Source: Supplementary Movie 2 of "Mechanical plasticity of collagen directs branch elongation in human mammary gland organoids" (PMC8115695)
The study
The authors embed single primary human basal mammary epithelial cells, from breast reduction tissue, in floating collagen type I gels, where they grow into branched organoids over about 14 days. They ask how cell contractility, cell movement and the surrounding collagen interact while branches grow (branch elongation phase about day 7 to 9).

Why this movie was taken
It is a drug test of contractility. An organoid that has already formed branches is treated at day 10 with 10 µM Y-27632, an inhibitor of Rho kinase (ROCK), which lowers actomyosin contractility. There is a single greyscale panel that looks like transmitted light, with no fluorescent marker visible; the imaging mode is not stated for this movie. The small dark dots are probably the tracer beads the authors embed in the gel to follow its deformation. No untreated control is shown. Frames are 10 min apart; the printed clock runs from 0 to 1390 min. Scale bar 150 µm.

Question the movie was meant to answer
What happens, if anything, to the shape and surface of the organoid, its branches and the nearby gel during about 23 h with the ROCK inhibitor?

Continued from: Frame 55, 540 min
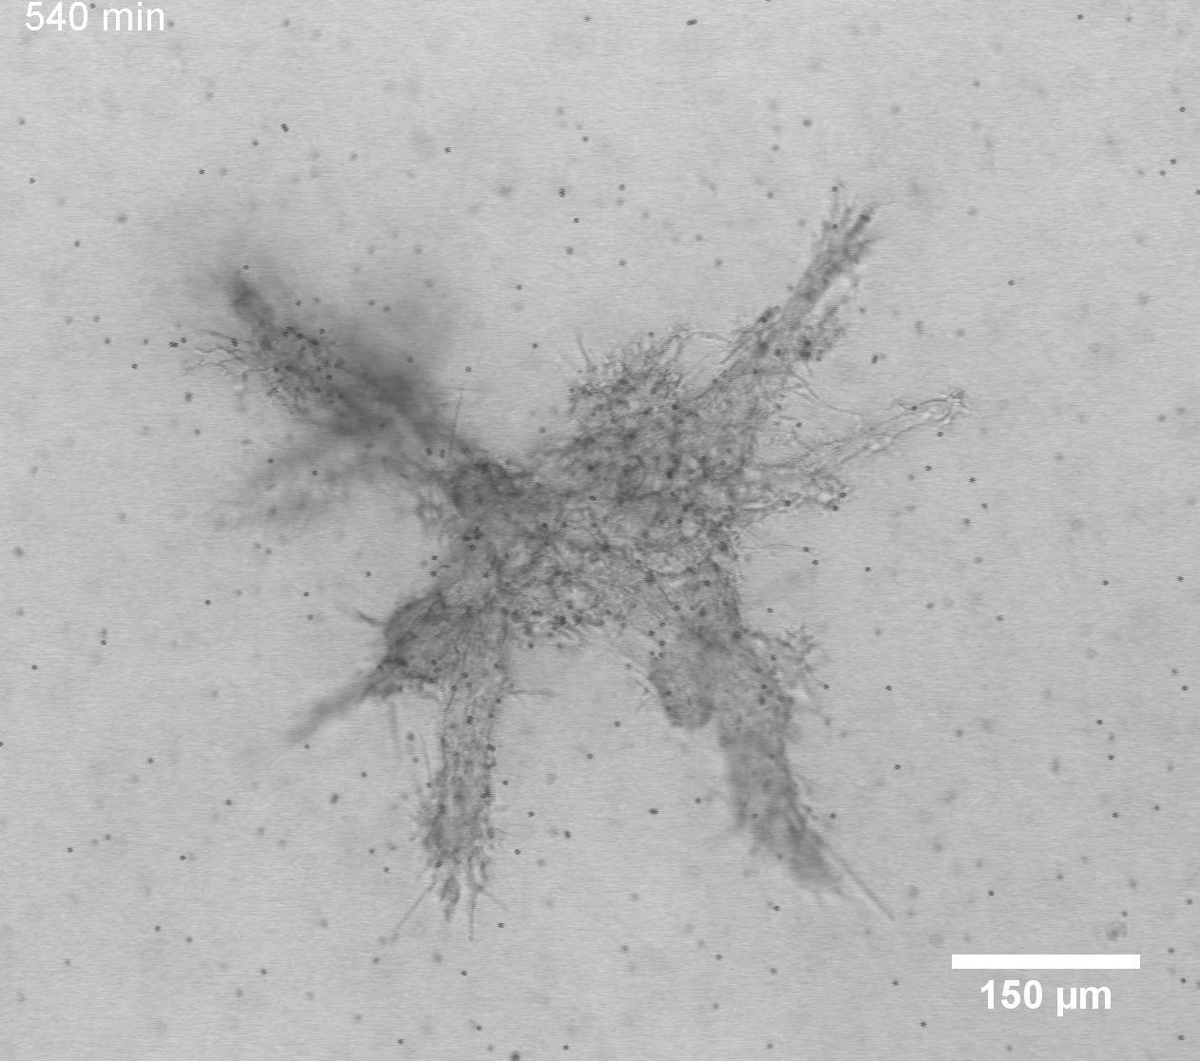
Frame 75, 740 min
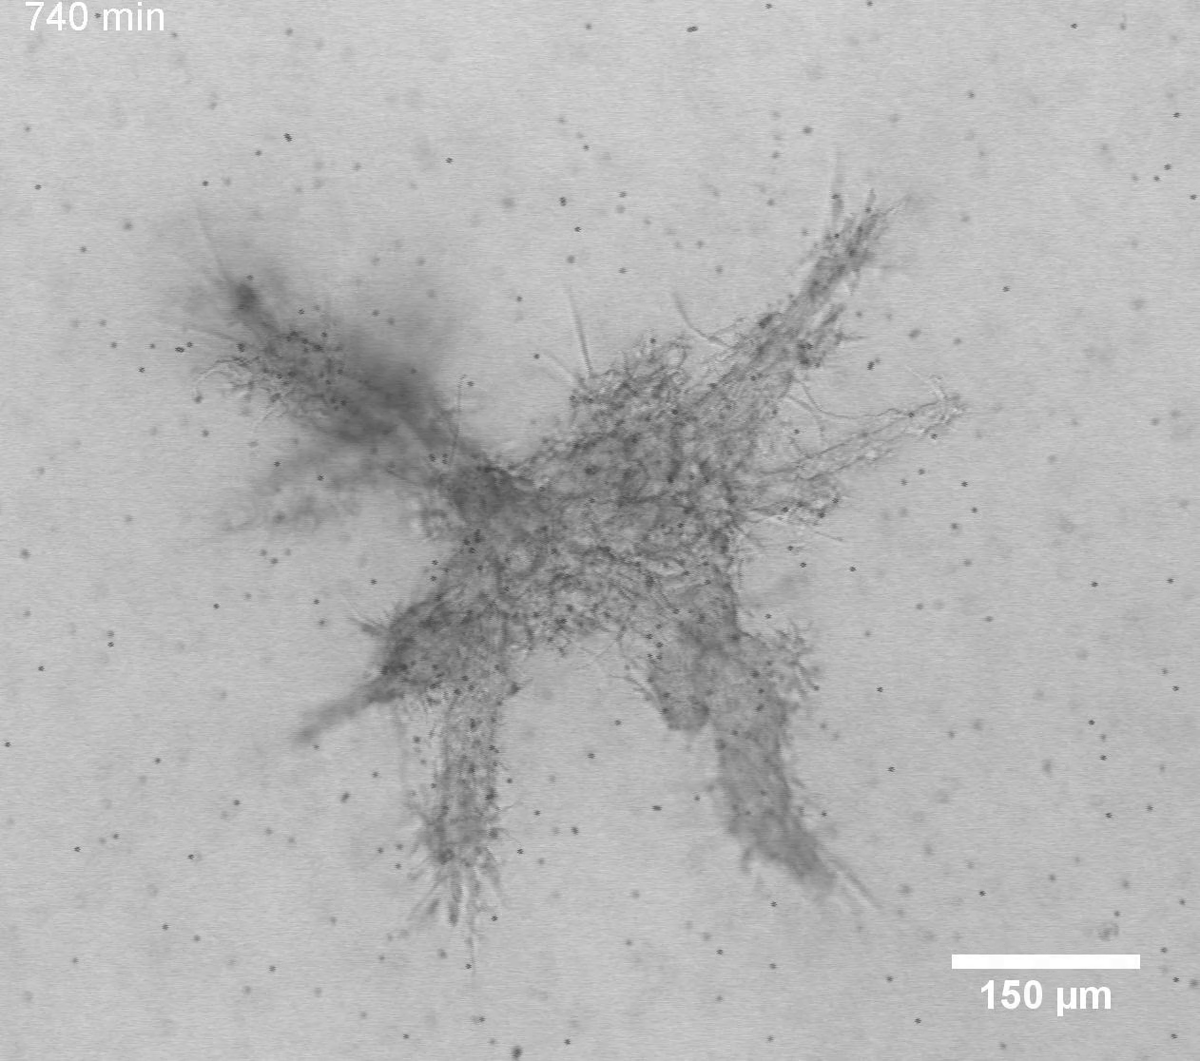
The organoid settles into a protrusive but stable state: surface cells keep remaking their extensions while whole-branch advance has nearly stopped. The core lobe now bears long, straight processes reaching up to about 70 µm, where shorter spikes stood before, and comparable ones appear at both upper branch tips. One thin process of the downward fan lengthens by about 25 µm although the tissue behind it hardly moves, while the long process at the lower right tip shortens by roughly 15 µm, so these extensions turn over. Of the branches themselves, only the upper right one advances perceptibly, by about 10 µm. With ROCK still presumably blocked, actin and microtubules probably support thin extensions, but few cell bodies follow them, perhaps because the cells lack the contractile force for coordinated forward movement.

Beads on all sides move another 4 to 8 µm inward, by much the same amount near the organoid and far from it. Uniform gel shrinkage should move distant beads more, and purely local pulling should move them less, so the pattern fits neither alone; pulling by this organoid, carried far along collagen fibres, probably adds to compaction of the gel. Branches hold their length and connections, so strong contractility seems unnecessary for maintaining them over this period.

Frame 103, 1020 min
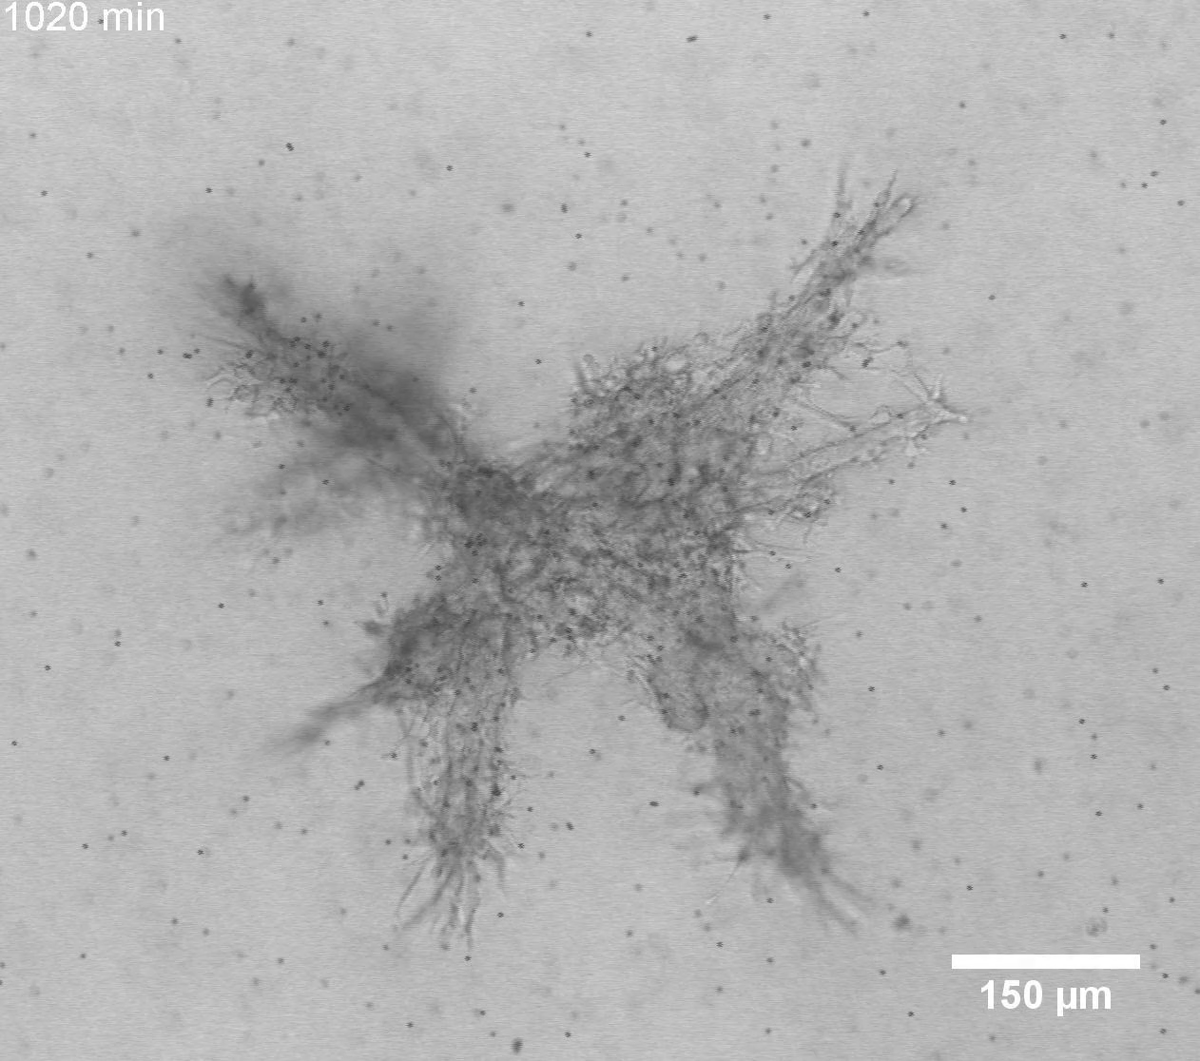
The organoid remains largely connected, but its surface cells are rebuilding their protrusions, and one cell probably leaves a branch. At about 830 to 870 min a dark spindle-shaped body appears on the long process of the lower right tip, moves outward by roughly 60 µm, separates, and by 920 min has rounded up beyond the process ends, where it stays. A leader cell has probably crawled out and lost its link with the cells behind. In this organoid system, continuous Y-27632 begun after the fifth day has been reported to dissolve cell-cell adhesion (PMC4582177). The body could also be a detached cell fragment.

The core lobe loses the long, straight processes seen at 740 min and now carries short, curved, knobbly ones, while the end of the right-hand strand sprouts forked arms and thin strands become prominent between it and the upper right branch. The downward branch loosens into roughly parallel strands ending in a wider fan. Weak actomyosin tension probably leaves retraction poorly coordinated; macrophages lacking Rho likewise become highly branched because their extensions retract badly (PMC4848558). The upper right, lower left and downward tips advance about 10 to 20 µm.

Beads still move inward, by about 5 to 11 µm. Several distant beads move farther than nearer ones, so compaction of the floating gel, perhaps driven partly by other organoids, now fits at least as well as local pulling.

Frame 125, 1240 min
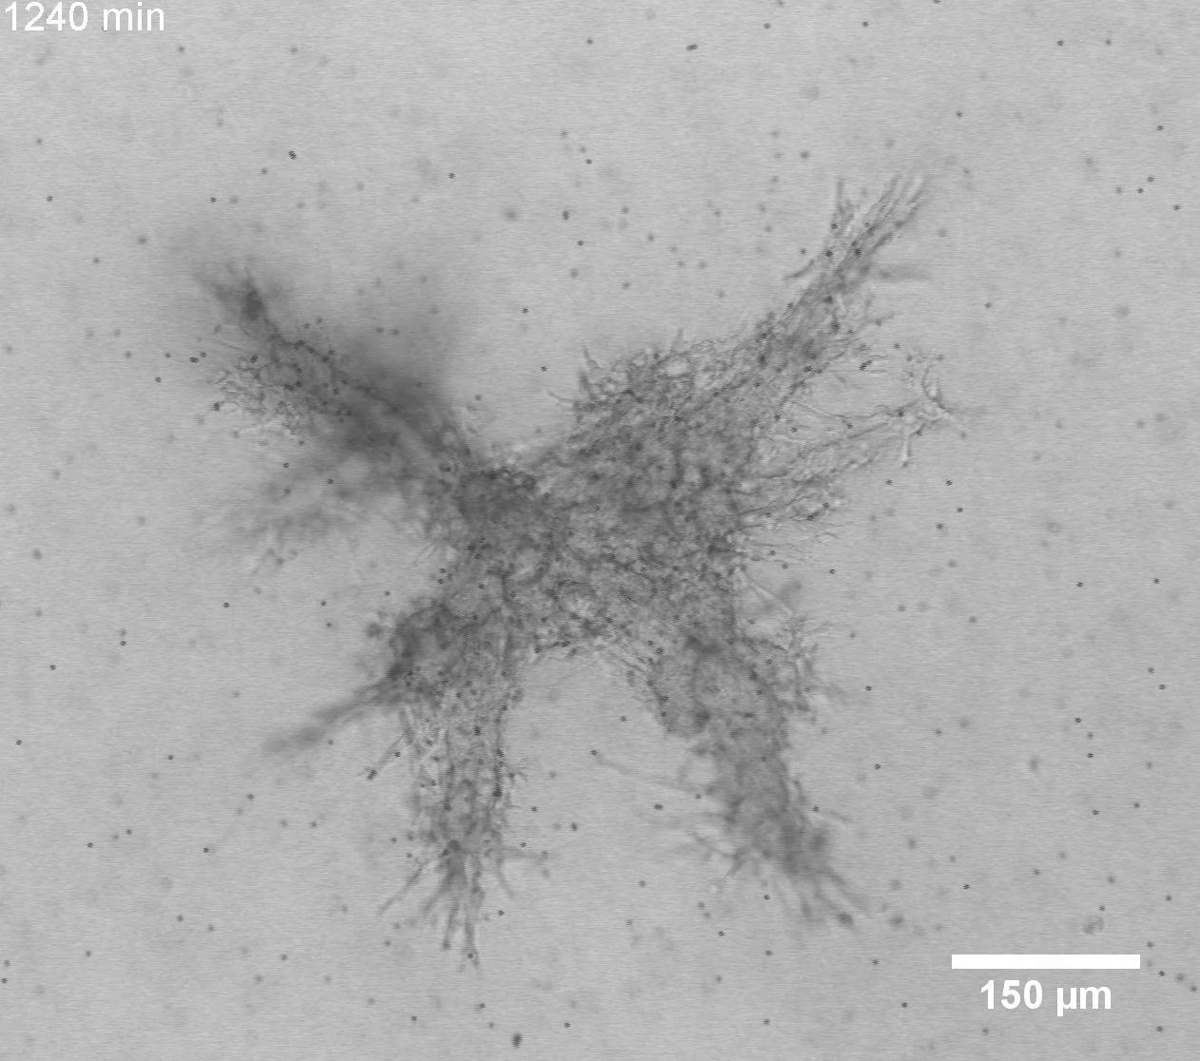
The organoid remains in its loosened, connected state, and its cells keep remodelling processes more than they lengthen whole branches. The clearest new structure is a thin process running sideways from the lower right branch into the open collagen between branches. It is first faintly visible at about 1120 min, reaches nearly 100 µm by 1190 min, where its end lies beside a pair of beads, and holds that length through 1240 min. Low cortical tension may let cells along a branch's side, not only its tip, form such arms; polymerizing actin can extend a process at 1 to 2 µm per minute, and microtubules perhaps support its length. Fifty minutes at constant length does not yet show that it is stable. A process on the outer flank of the downward branch grows to about 50 µm, this branch gains side processes near its end, and the right-hand strand's end branches more finely. The downward, upper right and lower left tips advance only about 10 to 15 µm.

Beads on most sides still move inward, by roughly 3 to 7 µm. Far beads generally move as much as near ones, so this again does not separate pulling by this organoid from compaction of the whole gel.

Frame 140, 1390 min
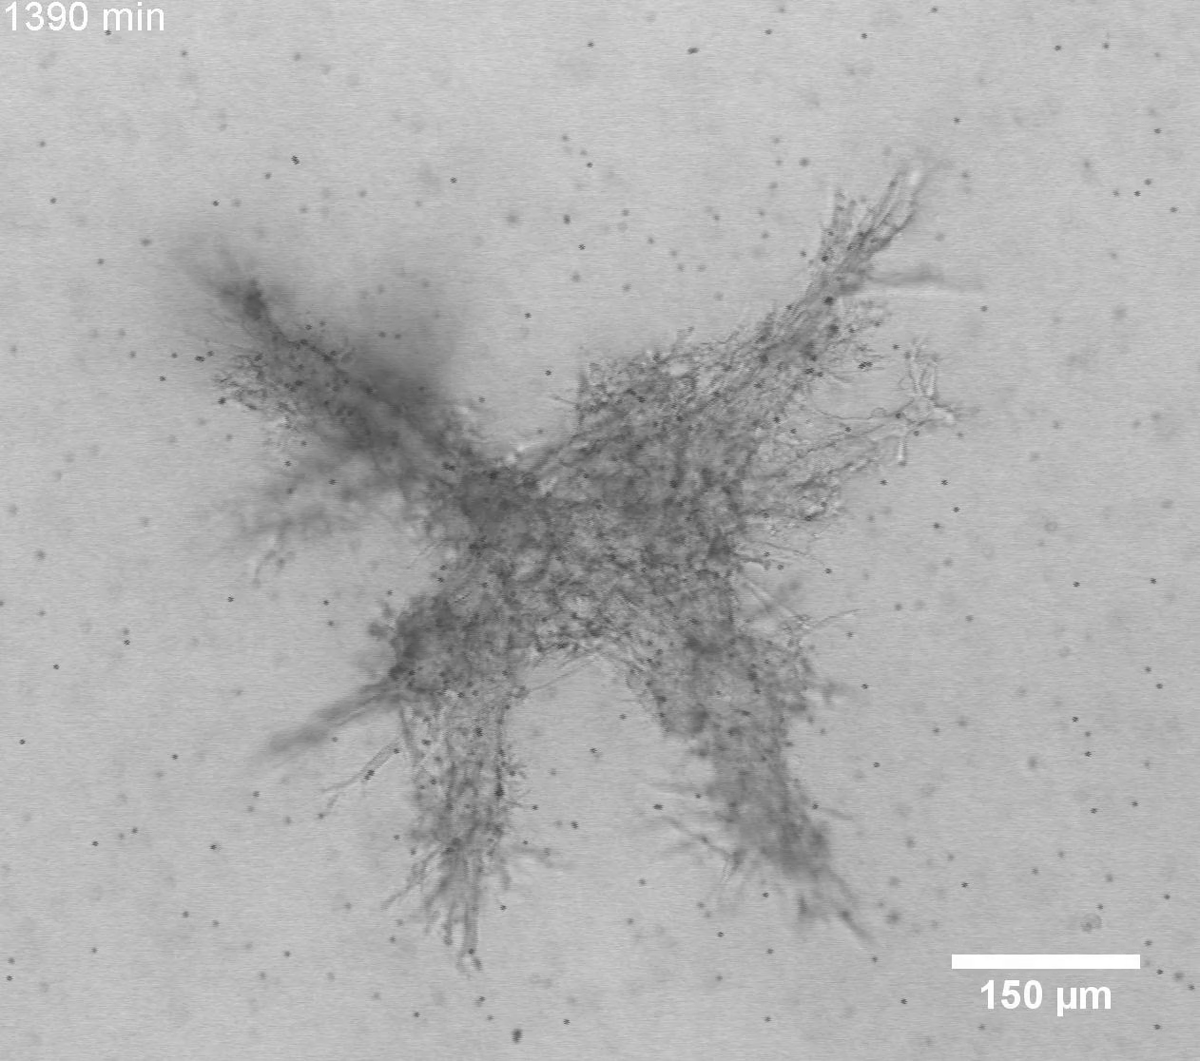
The organoid ends the day in its loosened, connected state, with surface cells still exchanging one process for another. The long side arm on the lower right branch draws back by roughly 20 µm after 1260 min and is lost from view in the last 10 to 20 min, leaving only shorter processes nearby; it retracted quickly or left focus at the end. Meanwhile a side process near the upper right tip lengthens by about 40 µm, the one on the downward branch's outer flank extends by about 25 µm and forks at its end, and a fine strand now spans the angle between that branch and the core. Retraction therefore continues with ROCK presumably inhibited, perhaps through residual myosin activity or loss of adhesion.

Main tips advance at most 10 to 15 µm. Beads near and far still creep inward by about 2 to 5 µm, so the gel shows no lasting recoil, though its compaction could mask lost traction. Overall, full ROCK activity seems unnecessary to keep formed branches joined, but probably restrains protrusion and keeps their surfaces compact; an untreated control is needed to attribute this to the drug.

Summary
Human basal mammary epithelial cells have built a connected core with branches in floating collagen. ROCK normally keeps myosin II active, tensing the cell cortex and pulling on matrix; Y-27632 should weaken that tension. At 0 min the branches are mostly compact cords, although fine processes already exist. By 10–40 min surface cells extend spikes, and the lone cell becomes pointed; early focus changes make exact onset uncertain. By 270 min bristles cover the core and branches, the rounded lobe and core gap are obscured, and a strand has joined the lone cell. The downward and upper right ends gain roughly half their eventual 95 to 110 µm in these first 270 min, partly as thin processes. From 540 min ends splay into fans, and later processes appear, fork and retract while main tips advance slowly. Around 830–920 min one cell probably leaves the lower right tip. Beads creep about 3 µm outward until roughly 100 min, then move steadily inward to the end. Otherwise the organoid stays connected through 1390 min.

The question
Under ROCK inhibitor the organoid keeps its core and main branches, but its compact surface becomes bristly and its tapered ends become splayed, protrusive fans. Frames at 0, 30 and 270 min show the transition; 1020 and 1390 min show that it lasts while individual processes turn over. The nearby gel relaxes outward only briefly; beads then move inward by roughly 25 to 35 µm between 270 and 1390 min. The movie answers the question partly: the shape change is clear, but its cause and the gel's tension are not. It has no untreated control or pre-drug recording, and neither myosin activity nor drug level is measured. In the paper's Movie 1, an organoid recorded without a stated drug for 22 h, in the day 7 elongation phase, keeps compact lobes and branches with only a few fine processes, which supports a drug effect but is not a matched control.

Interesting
First, the gel moves inward despite the inhibitor, after a brief outward phase. That phase resembles in size and timing the few micrometres of outward bead motion after cytochalasin D in Movie 5, so traction may first drop. The gel in Movie 1 also shrinks, by about 5% in 20 h against about 6 to 7% here, and floating gels of such branched organoids are known to contract from about day 12 (PMC4582177). Residual myosin activity, perhaps through MRCK, which also promotes myosin light chain phosphorylation (PMC3940853), recovering ROCK activity, or pulling by other organoids could explain it. The motion is clear; its source is uncertain, because near and far beads move alike. Tracking beads in three dimensions, including cell-free and untreated gels, then adding blebbistatin or fresh inhibitor, would separate these.

Second, processes keep forming and retracting while tip advance slows. The side arm grows to nearly 100 µm in about an hour, holds, draws back and is gone from view by 1390 min. Protrusion may be partly uncoupled from cell-body movement; I am moderately confident, since focus can hide processes, and tips also progress through gel that is moving against them. Labelled nuclei, actin and microtubules, with Arp2/3 inhibition or low-dose nocodazole, would test it.

Third, cells cross the organoid's border both ways. A strand meets the lone cell at about 130–150 min and the cell stays on as its spindle-shaped end, so it probably joined, perhaps guided by collagen fibres; confidence is moderate. Later a spindle-shaped body moves out along the lower right process, separates and rounds up, which suggests weakened cell-cell adhesion, but it could be a fragment. Membrane and cadherin labelling with fibre imaging would tell.

